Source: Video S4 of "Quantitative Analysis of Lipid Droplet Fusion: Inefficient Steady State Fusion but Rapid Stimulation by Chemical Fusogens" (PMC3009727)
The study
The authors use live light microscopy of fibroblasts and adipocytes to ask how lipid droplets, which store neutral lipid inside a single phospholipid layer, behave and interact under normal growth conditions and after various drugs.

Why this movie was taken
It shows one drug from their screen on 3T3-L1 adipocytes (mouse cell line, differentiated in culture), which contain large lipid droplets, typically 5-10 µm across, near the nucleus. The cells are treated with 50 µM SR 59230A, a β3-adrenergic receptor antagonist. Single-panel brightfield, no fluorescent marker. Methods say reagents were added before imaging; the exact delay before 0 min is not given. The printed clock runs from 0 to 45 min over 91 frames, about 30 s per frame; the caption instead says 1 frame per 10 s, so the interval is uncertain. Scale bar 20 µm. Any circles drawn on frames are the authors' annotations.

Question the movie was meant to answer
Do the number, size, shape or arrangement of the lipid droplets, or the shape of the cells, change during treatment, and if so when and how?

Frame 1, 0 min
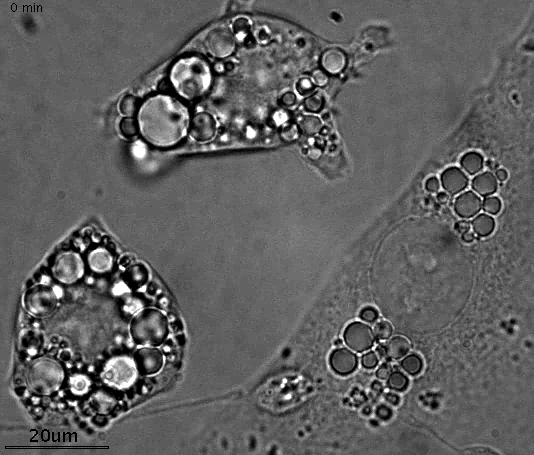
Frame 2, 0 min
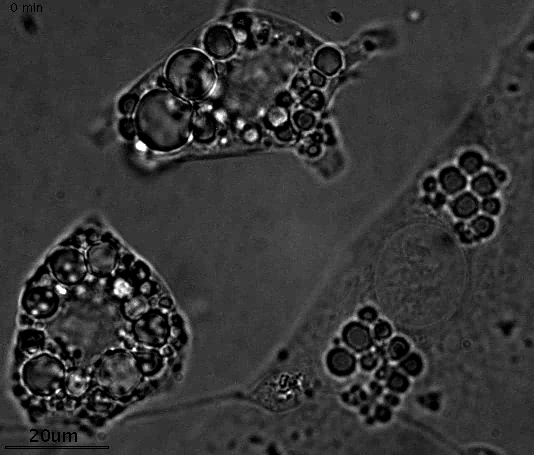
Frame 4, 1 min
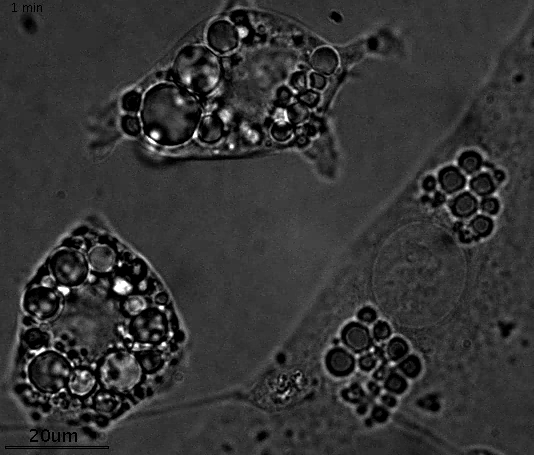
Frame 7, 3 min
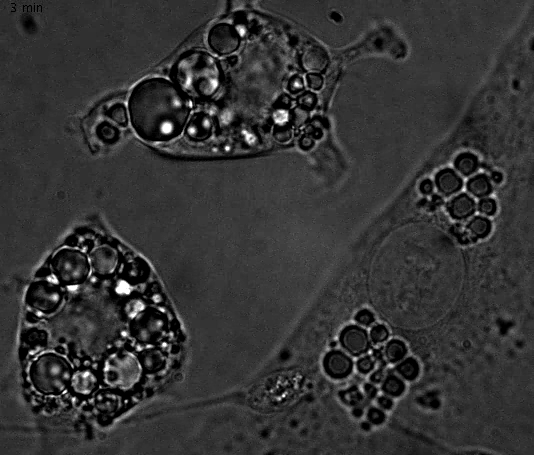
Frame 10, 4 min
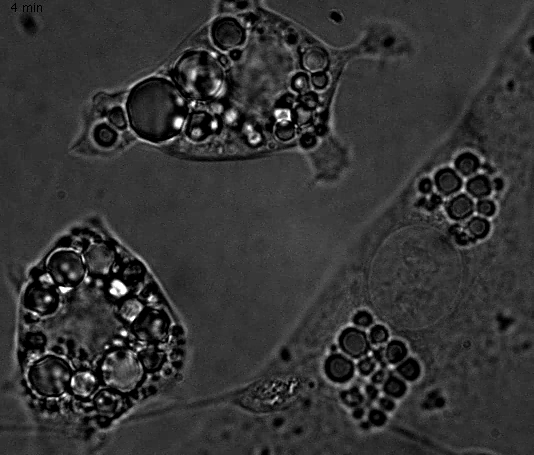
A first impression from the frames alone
The two fat depots of the flat cell converge across the nucleus during and after fusion. The notes treat the flat cell as holding still, but across the contact sheets its upper lipid store travels steadily toward the nucleus, while the lower store stays almost in place. By rough estimate from the sheets and scale bar, the centre-to-centre distance falls from about 36 to about 27 µm. Most of this happens after the upper cluster has pooled into one droplet (after about frame 44), and it looks continuous rather than jumpy. Frame-by-frame notes caught only small steps. Possible explanations are slow contraction of the whole cell, dynein-driven or actomyosin-driven centring of the pooled droplet, or loss of whatever held the cluster at a distance. It weakens the summary's statement that this cell fused without a change in cell mechanics. The shift is seen; its cause is inferred.

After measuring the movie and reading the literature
Fat stores converge mostly because the cell retracts
In one drug-treated fat cell, two fat stores on either side of the nucleus came about 9 µm closer together, roughly a third of it in a jump as one store merged into a single droplet and the rest slowly as the whole cell retracted with its contents.

No vehicle movie, cytoskeletal inhibitor or z-stack exists for this experiment, so what drives the motion cannot be tested. What follows is one cell.

The flat adipocyte keeps its fat in two clusters on opposite sides of the nucleus. Their centres do approach: 36.8 µm at frame 2, 37.0 at frame 43, 28.2 at frame 91. Stage translation cannot change a distance. The first reader's estimate was good, but 3.3 µm goes in a jump as the upper cluster pools (frames 43-47), and the supposedly still parts move: the lower store by about 3 µm and the nucleus by about 7. Both depots approach nuclear texture, by 5 and 3.6 µm.

Does the pooled droplet travel through the cell or with it? Patches of nucleus and cytoplasm, depots excluded, move in a graded way from frame 48 to 91: about 26-28 px downwards near the top, 5 px near the bottom. This field alone predicts a final separation of 28.8 µm; 28.2 is observed. Nuclear patches alone give 29.0 and the others alone 29.7; resampling by spatial block gives 26.9-31.6. The upper cell edge retracts over the same time. Whole-cell retraction therefore accounts for most of the slow phase. The result is weaker for the upper droplet taken alone: few patches lie level with it, and without the nucleus the prediction falls about 10 px (2 µm) short. A modest extra pull is not excluded. Before pooling, too, the upper cluster moved about 1.8 µm more than the field predicts, mainly sideways.

The pooling jump is not carriage: cytoplasm moved about 2 px and predicts no approach. The pooled sphere appears about 2 µm nearer the nucleus than the volume centroid of the three droplets that merged, but they account for only 75-80% of its volume, so hidden lipid may contribute. One event cannot show pinning.

In other movies, retraction carrying droplets inwards is seen in 2 of 2 testable cells. Clear convergence across the nucleus is not: in Video S8, same drug, depots close by only 1 µm; Video S3 with H-89 is suggestive by rough tracking.

The source paper states that all four drugs cause cell rounding, and Fig. 3a shows this field before and after. It does not measure the approach in the passages read. Fig. 3a's 30 min panel matches frames clocked at 42 min or later, so rates per minute are unsafe.

Verdict: real motion, mostly ordinary, consistent with the rounding the authors report. 'Slow contraction of the whole cell', one of the reader's options, fits best; its cause is untested.

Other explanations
1. Droplet-specific pull (dynein or actomyosin centring) as main cause of the slow phase: about 0.12. For: a possible excess up to about 2 µm and a poorly constrained field near the upper droplet. Against: nucleus and granules move along with it and both depots approach the nucleus by similar amounts.

2. Centroid artefact of merging: contributes, not the whole. Part of the 3.3 µm at frames 43-47 and perhaps 0.8 µm at frames 84-87. The upper droplet is single and moves smoothly through frames 48-84.

3. Pooled droplet pushes or squeezes the nucleus and cytoplasm: about 0.08. It would also give co-motion, but does not easily give the cell-edge retraction.

4. Stage drift or focus: about 0.02 for the separation. Focus may bias small-droplet radii.

5. Release of a tether holding the cluster away: about 0.03; nothing visible supports it, though the pooling jump would fit.

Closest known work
PMC3009727 (opened, source): nearest. Same cell; reports rounding and fusion. Left as new: only the numbers (separation, nuclear shift, carriage test) and the off-centre pooling.

PMC10120019 (opened, passages): droplets as passive mechanical inclusions indenting hepatocyte nuclei; no fusion or retraction movie in the passages read.

PMC3692517 (opened, passages): Plin1 droplet clusters near the microtubule organising centre, dispersal needs microtubules; no retraction in the passages read.

PMC5407891 (opened, passages): live droplet fusion in 3T3-L1 cells; no depot convergence in the passages read.

PMC7295813, PMC7173961 (abstracts only): actomyosin centring in extract droplets; leads only.

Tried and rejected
Nearest-edge gap and far extent: masks took in nearby granules. First affine fit: included patches outside the cell; redone. Patch-level bootstrap of 28.0-29.6: too narrow, patches overlap; replaced by block resampling, 26.9-31.6. First S8 tracks: false zero motion from a rounding bug; fixed and checked on synthetic drift, 7.2 px true, 7.39 found. Halo-peak edge position and lower-left cell roundness: too noisy. Total droplet volume: threshold and focus dependent.

